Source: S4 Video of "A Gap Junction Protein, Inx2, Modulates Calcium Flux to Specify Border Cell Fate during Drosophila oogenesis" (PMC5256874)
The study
The authors lower or alter the gap junction protein Innexin 2 (Inx2) in the follicle cells, the somatic epithelium around the germ line cells of the Drosophila egg chamber, and test what this does to signalling and to the specification of border cells, which arise from anterior follicle cells.

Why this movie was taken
It is the Inx2-depleted sample, to be compared with a control movie without the RNAi. Genotype c306-Gal4; UAS-GCaMP6/UAS-inx2RNAi: the driver is strong in anterior follicle cells and expresses both the calcium sensor GCaMP6 (green, brighter when free calcium rises) and the RNAi against inx2. Live confocal imaging of a dissected egg chamber, 63x oil objective. Left panel: green over the Nomarski (transmitted light) image; right panel: green alone, same field. 73 frames, about 5 s apart; the printed clock runs from 0 to 360 s. Scale bar 20 µm.

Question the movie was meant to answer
When Inx2 is depleted, what does the calcium signal in the follicle cells do over time, in which cells, and how does its brightness change?

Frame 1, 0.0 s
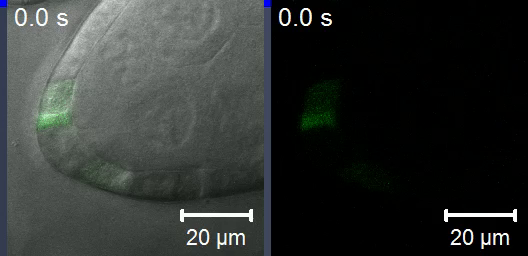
The follicle cells form a one-cell-thick epithelium around the germ line, their apical faces against what are probably nurse cells, judging by the large rounded nuclei inside. Anterior follicle cells near the polar cells normally receive the Unpaired signal, activate JAK-STAT and become border cells, which later leave the epithelium. Innexin channels join follicle cells and, in other epithelia, let calcium or IP3 pass between neighbours, so a rise in one cell can recruit others. Here c306-Gal4 drives both GCaMP6 and inx2 RNAi, so the film asks whether depleted cells still raise calcium, how often, and whether rises stay confined to single cells.

At the start, calcium reporting is uneven. One narrow cell at the rounded end of the chamber is brightest across its whole apical-basal depth, its neighbour on one side is moderately bright, and a small group farther round the curve is faint. The other follicle cells are nearly dark. The step at the border between bright and dim cells fits poor calcium sharing, but one frame cannot prove it: uneven Gal4 expression would give different GCaMP6 levels and the same pattern. Only changes within each cell over time can separate a calcium transient from a steadily high baseline or more sensor. The epithelium itself looks intact.

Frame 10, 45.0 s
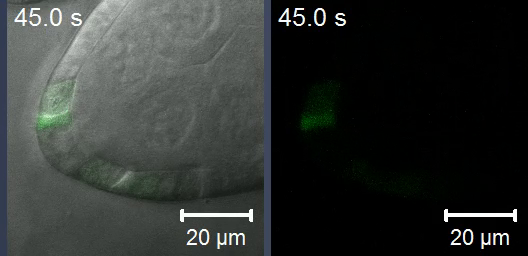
The brightest follicle cell holds its calcium signal nearly level for 45 s, losing only about a tenth, and its moderately bright neighbour loses slightly more. GCaMP6 responds within seconds, so the brightest cell is not showing a brief spike; a sustained high calcium level or simply more sensor fits better. The sharp step between the two also persists, which fits weak sharing but would equally follow from unequal expression.

The faint group farther round the curve does change. Between 5 and 10 s the follicle cell just beyond its first members, away from the rounded end, brightens more than fourfold from near darkness, as far as so dim a baseline can be measured. It stays up to 45 s while the first members fade by about a fifth. Gal4 output cannot change that fast, and a focus shift should not switch on one cell while its neighbours fade, so this is probably a calcium rise. It is dim, but dimness may reflect little sensor rather than a small release. From about 25 s the tissue just outward begins to brighten very faintly, which would fit slow leakage of IP3 or calcium through residual channels, or an independent release from internal stores. The event stays local: the cells between this group and the bright pair remain nearly dark.

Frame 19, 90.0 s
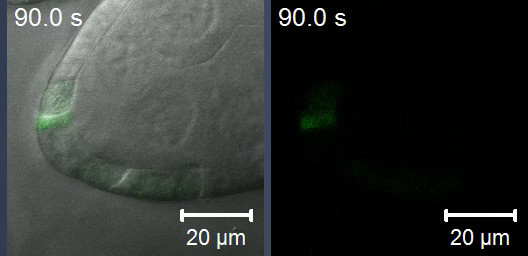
The calcium rise in the faint group now spreads outward and strengthens. The next stretch of follicle epithelium, which had been creeping up faintly, brightens sharply between 45 and 50 s, about 40 s after its inner neighbour and in the same direction away from the rounded end. The inner neighbour brightens again with it, and both climb to a shared peak at about 70-75 s, while the group's first members keep fading. Recruitment in order, a slow lead-in and then a common peak make cell-to-cell passage of IP3 or calcium through residual Inx2 or other innexins more plausible than before. Two independent store releases, or one signal reaching both cells, could still give this pattern. The signal stops at a lateral cell border, which could mean poor coupling there or too little sensor beyond it.

By 85-90 s both cells are already falling, so clearance by calcium pumps has probably begun to outrun release. The brightest cell shows no spike and dims only a little, and its moderately bright neighbour fades more clearly; bleaching or falling calcium could cause that slow loss. The cells between this pair and the faint group remain nearly dark.

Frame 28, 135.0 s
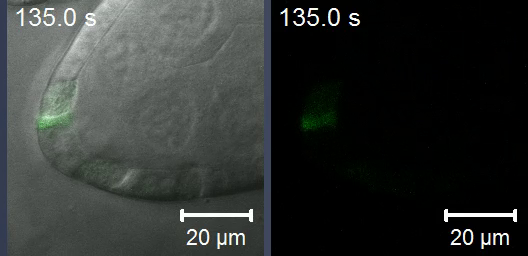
The calcium rise in the faint group ends quickly and together. The two follicle territories that came on about 40 s apart both fall through half of their peak at about 90-95 s. Most of the signal is gone by 100-105 s, and only a slow residual fading follows to 135 s. The outer territory was therefore up for about 45 s and the inner one for about 85 s, so this was a calcium transient rather than fixed sensor expression. The decline probably reflects SERCA pumping calcium back into the ER and plasma-membrane pumps exporting it, once release has waned. Bleaching or defocus fits poorly, because the first members of the group, the brightest cell and its neighbour show no such abrupt fall. A shared ending after staggered starts would fit two cells still partly coupled to each other, though a common signal fading for both could do the same.

The brightest cell shows no spike beyond small fluctuations, and its neighbour goes on fading gradually. No new cell lights up and the cells between the two groups stay nearly dark, so the spread has stopped without recruiting the wider epithelium. This fits poor coupling overall, but one depleted chamber cannot show that it is abnormal.

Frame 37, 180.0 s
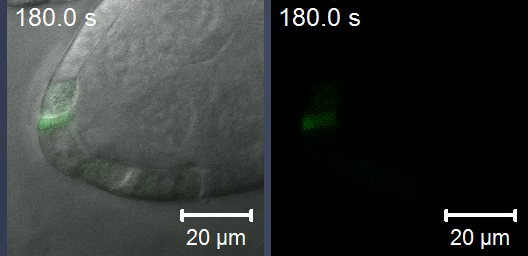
The follicle epithelium is largely quiet over these 45 s: no cell shows a clear new calcium rise, and the transient in the group farther round the curve does not restart. That group's first members fade further but at 180 s are still faintly above the outermost cells, which are at the detection limit. A resting level with calcium pumps balancing leak would look like this.

The brightest cell does not fade smoothly. Its signal wavers by roughly a tenth, dips near 160-170 s and has recovered by 175 s, while its neighbour declines steadily. These could be small calcium fluctuations, or slight movement of a narrow cell in the optical section. Since the start the neighbour has lost about half its signal and the brightest cell about a quarter. Bleaching alone should take a similar share from both, so falling calcium or slow focus drift in the neighbour probably adds to it. The neighbour's apical face, straight at first, has begun to bow slightly toward the germ line.

The brightest cell keeps its lead after three minutes, so its high signal is probably more sensor, a steadily raised baseline, or both. If its calcium really is high, it is not recruiting the nearly dark cell on its other side, as expected if coupling is weak.

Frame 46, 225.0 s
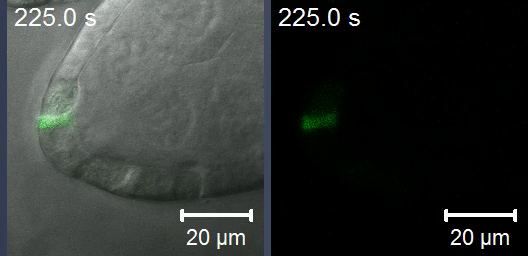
The brightest follicle cell now raises its calcium by itself. Its GCaMP6 signal nearly doubles between 185 and 190 s, within a single 5 s step, and peaks at about 195-200 s. The rise fills the cell's whole apical-basal depth and is strongest basally. It then declines smoothly, and at 225 s about half the gain remains. A fast rise with a slower fall is typical of store release, probably through IP3 receptors, followed by pumping into the ER and out of the cell. Bleaching cannot brighten a cell, and a focus shift is unlikely because the adjoining cell does not brighten with it. The cell's signal therefore includes changing calcium, though its high baseline may still reflect expression.

The moderately bright neighbour, which has visible sensor, stays at its previous level through the rise, and the cell on the other side stays nearly dark. The faint group fades further. A transient confined to one cell fits weak coupling after Inx2 depletion, although a release can also stay local in coupled tissue. The neighbour's apical face continues to bow toward the germ line, a slow change already under way before this rise.

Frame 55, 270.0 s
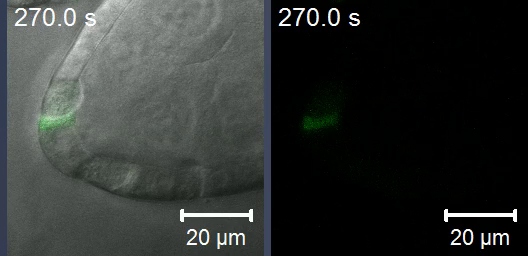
The brightest follicle cell is recovering from its solitary calcium rise. Its GCaMP6 signal falls smoothly, with about four fifths of the gain gone by 250 s and nearly all by 270 s, and no second rise interrupts it. A decline over tens of seconds is much slower than GCaMP6 needs to release calcium, so the cell is probably still leaking or releasing some while its ER and plasma-membrane pumps bring the level down. Bleaching probably adds to the fall. The signal settles well above that of its neighbours, so the cell keeps a high baseline, from more sensor, raised resting calcium or both.

The moderately bright neighbour shows no delayed rise, now more than a minute after the event began. This weakens the idea of slow spread to that side, unlike the ordered recruitment seen earlier in the faint group, which stays barely detectable and does not restart. The rise has ended where it began, as weak coupling predicts.

The neighbour is changing shape instead: its apical face now bulges clearly into the germ line, about 2 µm beyond its starting position, and the nearest cell of the faint group also arches. Falling tension at the apical surface, cell swelling or decline of the dissected tissue could do this; slow focus drift may exaggerate it.

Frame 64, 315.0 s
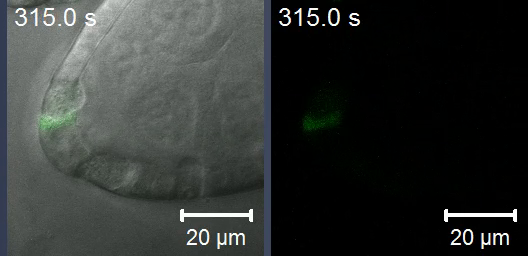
The follicle cells have returned to rest: no calcium transient starts in any of them over these 45 s. The brightest cell fades slowly, without a step or spike, passes below its pre-rise level by about 290 s, and its signal still spans its apical-basal depth. Its pumps have probably brought calcium close to balance with leak and residual release, with bleaching or slow focus drift adding to the loss.

About two minutes have passed since this cell's rise peaked, and it has not fired again, so the event looks isolated rather than one beat of a fast, regular oscillation. Stores that refill slowly or too little IP3 could both explain the silence. The adjoining cell, now only faint, shows no delayed response, and the group farther round the curve stays near the detection limit. This adds little to the case for weak coupling, because without a new release there is nothing to spread.

The adjoining cell's apical bulge keeps growing, now roughly 3 µm into the germ line, and the brightest cell tilts along its flank. With no calcium rise in the bulging cell, this reshaping has no visible calcium trigger of its own; altered tension, swelling or dissection stress are possible causes.

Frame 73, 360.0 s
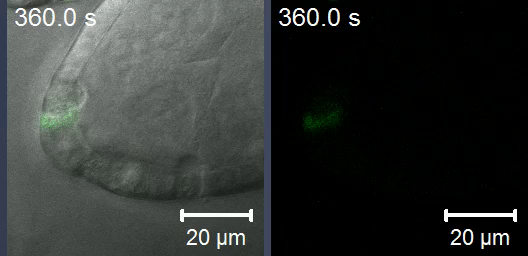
The follicle cells stay quiet to the end: none starts a clear calcium rise in these last 45 s. The brightest cell holds its GCaMP6 signal level to 360 s. Its outline becomes broader and more tilted beside the bulging neighbour, while its brightness does not step, so this is a change of shape or focal plane rather than of calcium. The abrupt change in texture in the last frame is an image-compression refresh and carries no biology. The neighbour fades a little more, and the group farther round the curve remains near the detection limit.

Over six minutes, then, the Inx2-depleted cells showed one dim rise that took in two adjacent territories in turn, at about 10 s and 50 s, and ended in both at about 90 s. They also showed one solitary rise, beginning just before 190 s, that its neighbours did not share. The cells can still raise calcium, but rarely and locally. Poor passage of IP3 or calcium between cells would explain this, as would weak stimulation or uneven sensor expression. In wing discs, Inx2 knockdown likewise abolishes the large waves but leaves small local flashes that sometimes cross a few cells (PMC4980486).

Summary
Anterior follicle cells can raise cytosolic calcium, probably by IP3-receptor release from internal stores, and pumps then clear it. Gap junctions may let IP3 or calcium recruit neighbours, as they do through Inx2 in wing discs (PMC4980486). In this Inx2-depleted epithelium, calcium activity was sparse. One narrow cell at the rounded end stayed brightest throughout, beside a moderately bright neighbour that lost about three quarters of its signal, while most other cells were nearly dark. Farther round the curve, one cell brightened between 5 and 10 s and the territory beyond it at about 50 s, after a faint lead-in. Both peaked at about 70-75 s and fell together, half gone by 90-95 s and mostly by 105 s. The brightest cell nearly doubled alone between 185 and 190 s, peaked by 200 s, lost half the gain by about 225 s and was near its earlier level by 270 s. Its neighbours showed no matching rise, and it did not fire again. Slow fading was unequal between cells, so it probably combines bleaching, focus drift and falling calcium, and cannot be read as calcium loss alone. From about 180 s the neighbour's apical face bulged increasingly into the germ line.

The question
After Inx2 knockdown, calcium signal is mostly low, slowly fading and confined to a few anterior follicle cells, with two episodes in six minutes: sequential brightening in the faint group (about 10-95 s) and a solitary near-doubling in the brightest cell (from just before 190 s, largely recovered by 270 s). No wave crosses the epithelium. The companion control without RNAi (S3 Video), over the same six minutes, shows more cells with visible signal and roughly ten local rises by the same measure against two here. In one of them, at 200-205 s, the neighbouring cell joins within 5 s. That contrast fits a role for Inx2 in both the frequency and the spread of calcium rises. It compares one chamber with one, display gain and sensor level may differ, and dim cells could hide events here, so it does not prove cause; replicates with expression level and knockdown measured would.

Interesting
1. The faint group switched on in order, about 40 s apart, yet peaked and ended together. This could be slow spread and partial coupling through residual Inx2 or other innexins, or a shared outside signal, or independent releases. I am confident of the timing but not the cause. Uncaging IP3 in one cell, with and without a gap junction blocker or a second innexin RNAi, would separate them.

2. One cell kept a high signal beside nearly dark cells yet could still rise. It may have high resting calcium, more sensor or a distinct identity. I am confident of the difference, not its cause. A calcium-insensitive red protein under the same driver, with polar-cell and border-cell markers, would test this.

3. The neighbour's apical face, straight at first, was slightly bowed by 180 s and bulged roughly 3 µm toward the germ line by the end, without a calcium rise of its own; the nearest cell of the faint group arched too. It could reflect weakening adhesion, changing tension, swelling or dissection stress. I am fairly confident that the outline changed, but slow focus drift may enlarge it and the cause is open. Z-stacks with membrane and myosin markers in control and knockdown chambers would test it.

